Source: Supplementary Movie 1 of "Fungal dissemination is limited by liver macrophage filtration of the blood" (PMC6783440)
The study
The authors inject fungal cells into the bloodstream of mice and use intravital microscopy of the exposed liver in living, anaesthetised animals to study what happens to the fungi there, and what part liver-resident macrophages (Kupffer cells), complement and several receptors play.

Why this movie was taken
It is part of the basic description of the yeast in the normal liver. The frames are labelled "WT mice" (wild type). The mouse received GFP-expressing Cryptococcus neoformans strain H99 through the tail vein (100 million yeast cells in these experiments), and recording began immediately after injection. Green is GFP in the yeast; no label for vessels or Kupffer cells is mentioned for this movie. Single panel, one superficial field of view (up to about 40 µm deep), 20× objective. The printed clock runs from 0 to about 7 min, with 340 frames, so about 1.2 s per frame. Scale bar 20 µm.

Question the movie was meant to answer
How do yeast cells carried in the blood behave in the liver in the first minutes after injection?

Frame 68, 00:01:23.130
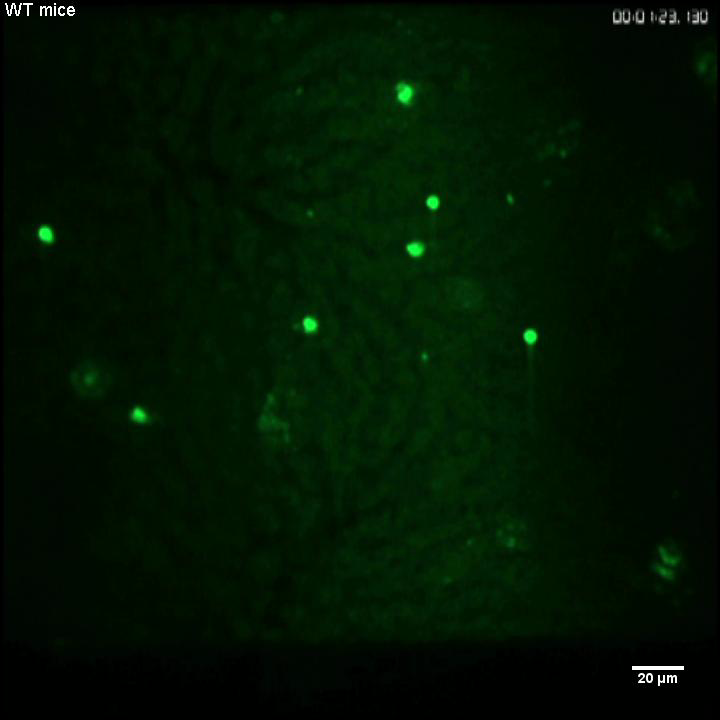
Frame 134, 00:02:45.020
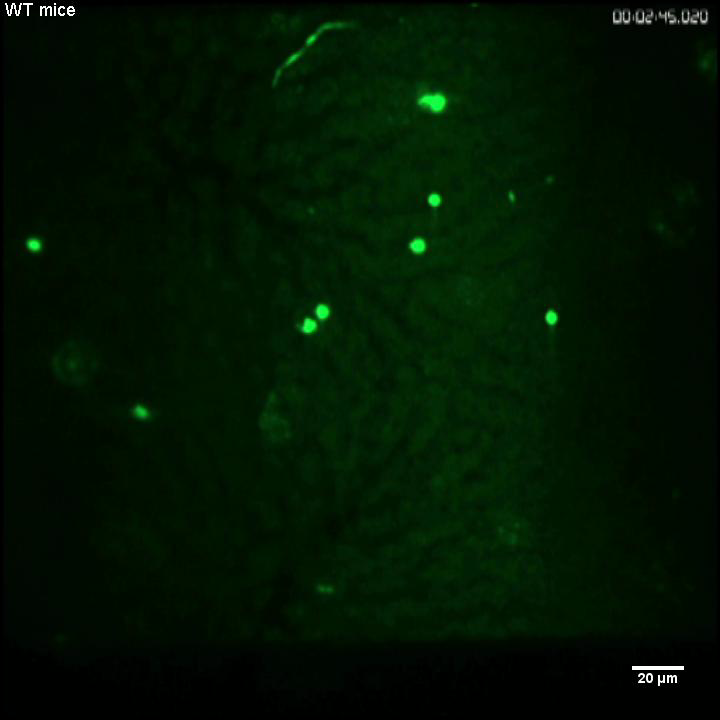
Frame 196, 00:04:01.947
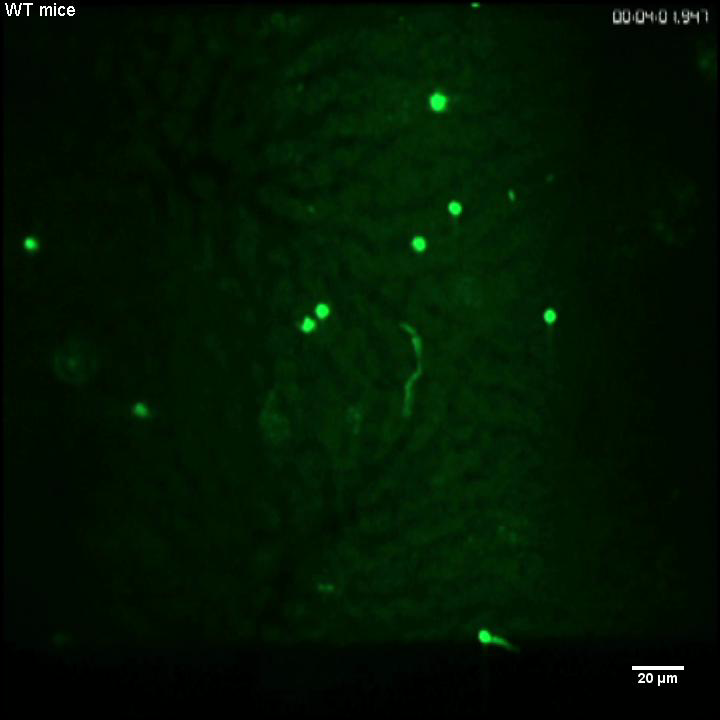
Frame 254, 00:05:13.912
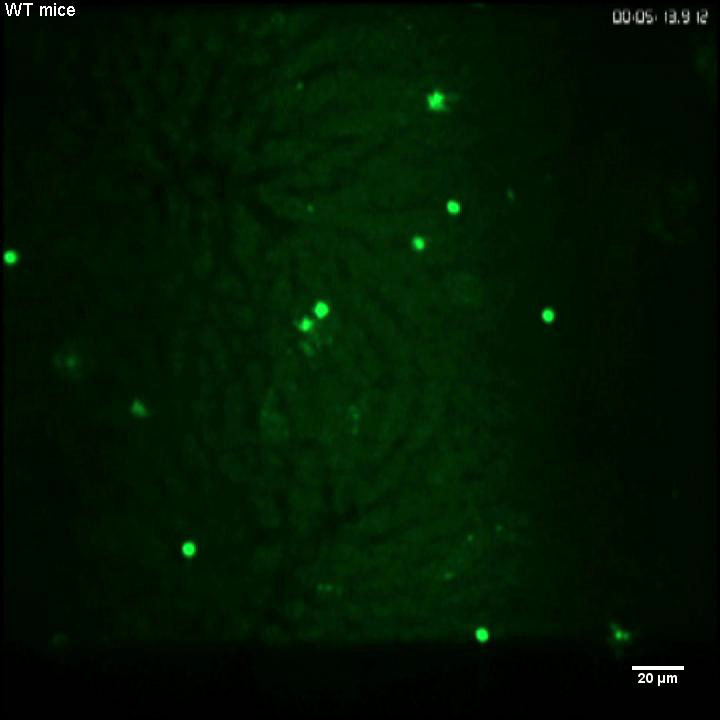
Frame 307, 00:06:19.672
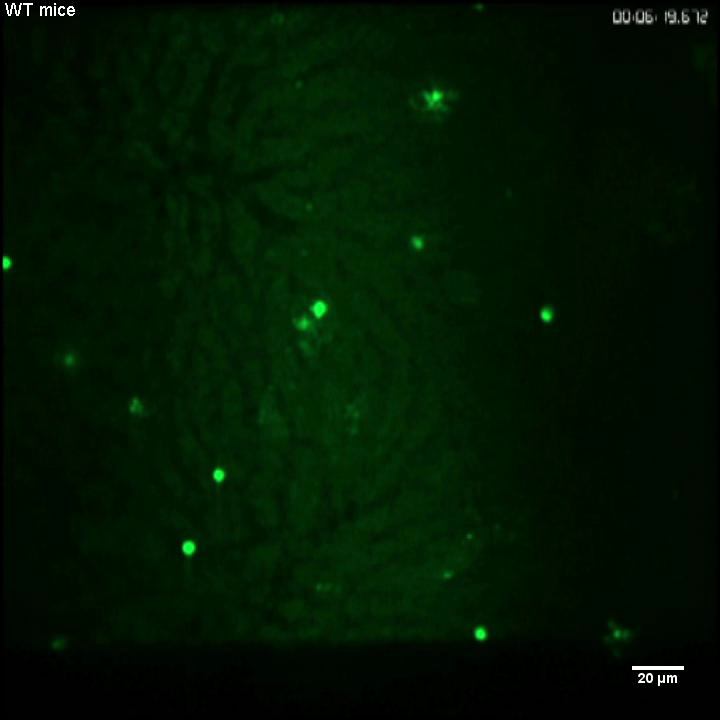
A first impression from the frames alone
One 'arrested' yeast never fully stops: it creeps downstream in one direction for about six minutes. Seen: this yeast is present by 60 s and moves in nearly every sampled panel in the same sense, away from the inlet. It mixes slow drift with a faster stretch at about 290-310 s. I estimate roughly 20 µm net from the sheets, while the neighbouring held yeast on the same flank shifts only a few micrometres, so tissue drift cannot explain most of it. The notes treated it as held, with one late creep. Established: other intravital work has described slow migration of Kupffer cells along sinusoids. Inference: micrometres per minute is far slower than the flow-driven slips. It could be carriage by a crawling, unlabelled macrophage or leukocyte, or continuous squeezing of a wedged cell under pressure. If it is carriage, captured yeast are relocated within minutes.

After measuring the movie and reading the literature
One captured yeast slips onward in short bouts
One of about a dozen yeast cells caught in this mouse liver field slid about 21 micrometres further on over four to five minutes, in two short slips separated by rests and slow drift, while the others mostly stayed put or jumped suddenly.

What is missing comes first. No phagocyte or vessel is labelled in this movie, there are no beads, and the macrophage-depleted panel has only four usable yeast, none of which creeps. The cause therefore cannot be decided.

What is seen is one yeast. It enters as a streak, stops by frame 42, and then, after subtracting the motion of nearby tissue texture, moves about 55 px (21 µm by the bar) between frames 45 and 262, almost in a straight line and without backing up. Tissue patches move only a few pixels. It is not a continuous creep: it drifts slowly, slips 4.7 µm in about 14 s, rests for about 90 s, edges on, slips 6 µm in about 17 s, slows, and rests at the image border. The early drift overlaps a tissue excursion, and the end is clipped. The scale bar and the 0.5 mm field in Methods disagree, so true distances could be larger.

It is also an exception. With landings and departures trimmed, 1 of 15 held tracks in this movie moves more than 10 px, and the other 14 move 7 px or less. Three other arrested yeast jump abruptly and stop again. In the C3-deficient movie 1 of 8 passes 10 px, at 13.6 px, part of which is tissue. In the control-liposome panel 5 of 20 pass the equivalent distance, three of them only just. No other yeast repeats the long multi-bout path.

I favour stick-slip: a lodged or weakly tethered yeast yielding in bouts to blood pressure (about 60%, inferred). The abrupt jumps nearby, the one-way path and the rests fit. The rarity of creep and its absence among four yeast without macrophages do not help this reading. Carriage by a crawling neutrophil or monocyte (about 20%) or by a Kupffer cell (about 13%) remains open; neutrophils are described doing this to Cryptococcus in brain vessels. The jumps and the creep may not share one cause, and I have not shown that slipping leads to release.

The paper states that yeast stop 'without tethering, rolling, or crawling', counts three seconds of stillness as capture, and separately counts escape. Figures 1 to 3 show stills, capture and escape, not displacement while held. Trapping and release are known, so what is new is small: a measured track showing that one captured yeast was only provisionally fixed.

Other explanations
1. Carriage by a crawling unlabelled neutrophil or monocyte, about 20%. For: 4-21 µm/min fits; the behaviour is limited to 1 of 15 tracks, as a chance encounter would be; neutrophils are reported to engulf arrested Cryptococcus in brain vessels and crawl on (review opened). Against: movement begins within about a minute of arrest, pauses are long, no reversals, no cell visible.
2. Carriage or pulling-in by a Kupffer cell, about 13%. For: most stopped yeast touch Kupffer cells (Fig. 1d); 0 of 4 creep in the depleted panel, against 5 of 20 in its control, a difference this small sample cannot establish. Against: 6 µm in 17 s and 21 µm overall look large and fast for a resident macrophage (general knowledge; no speed found in the papers opened).
3. Tissue drift, about 4% for the whole effect. Patches and the other 14 tracks move several times less. It does contaminate frames 68-100.
4. Focus change, tracker swap or border clipping, about 3%. The same round yeast is followed by eye through both bouts; clipping affects only the end.

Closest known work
Nearest opened: PMC4969284 (review by Shi and Mody): C. neoformans stops suddenly in brain capillaries of similar or smaller bore; neutrophils engulf arrested yeast, crawl on and return to flow. Same: arrest, then relocation. Differs: brain, labelled neutrophils, no slow slip in the passages read.
PMC6783440 (source; opened): same movie; sudden stop and release, no displacement while held.
PMC9022829 (opened; zebrafish): Cryptococcus lodges by size; established masses were not seen to move along vessels. Differs: later, fish.
PMC7527534 (opened; liver imaging review): Kupffer cells as a blood filter, migration into granulomas; no carriage of fresh catch in the passages read.
PMC6734394: seen in search only, not opened.
The 2010 brain trapping study was not available.
Left as new: a measured multi-bout track of one arrested yeast in a liver sinusoid.

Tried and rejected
- Continuous creep: rejected; two fast bouts and a rest of about 90 s.
- Creep as a general property of held yeast: rejected; 1 of 15 WT and 1 of 8 C3-/- tracks.
- Tissue drift as main cause: rejected.
- Patches jumping ~15 px at frames 110-115 looked like local tissue slip; they contain the ring of a defocused yeast that itself jumped.
- First tracker returned no output; rewritten. It links up to 10 px per step, so jumps split tracks and a yeast can count twice.
- Clodronate: a 16.6 px 'track' is the scale bar, masked in a check.
- Earlier net values of 15-65 px in other tracks were mostly landings, jumps or departures; with those ends trimmed most fall to 7 px or less.

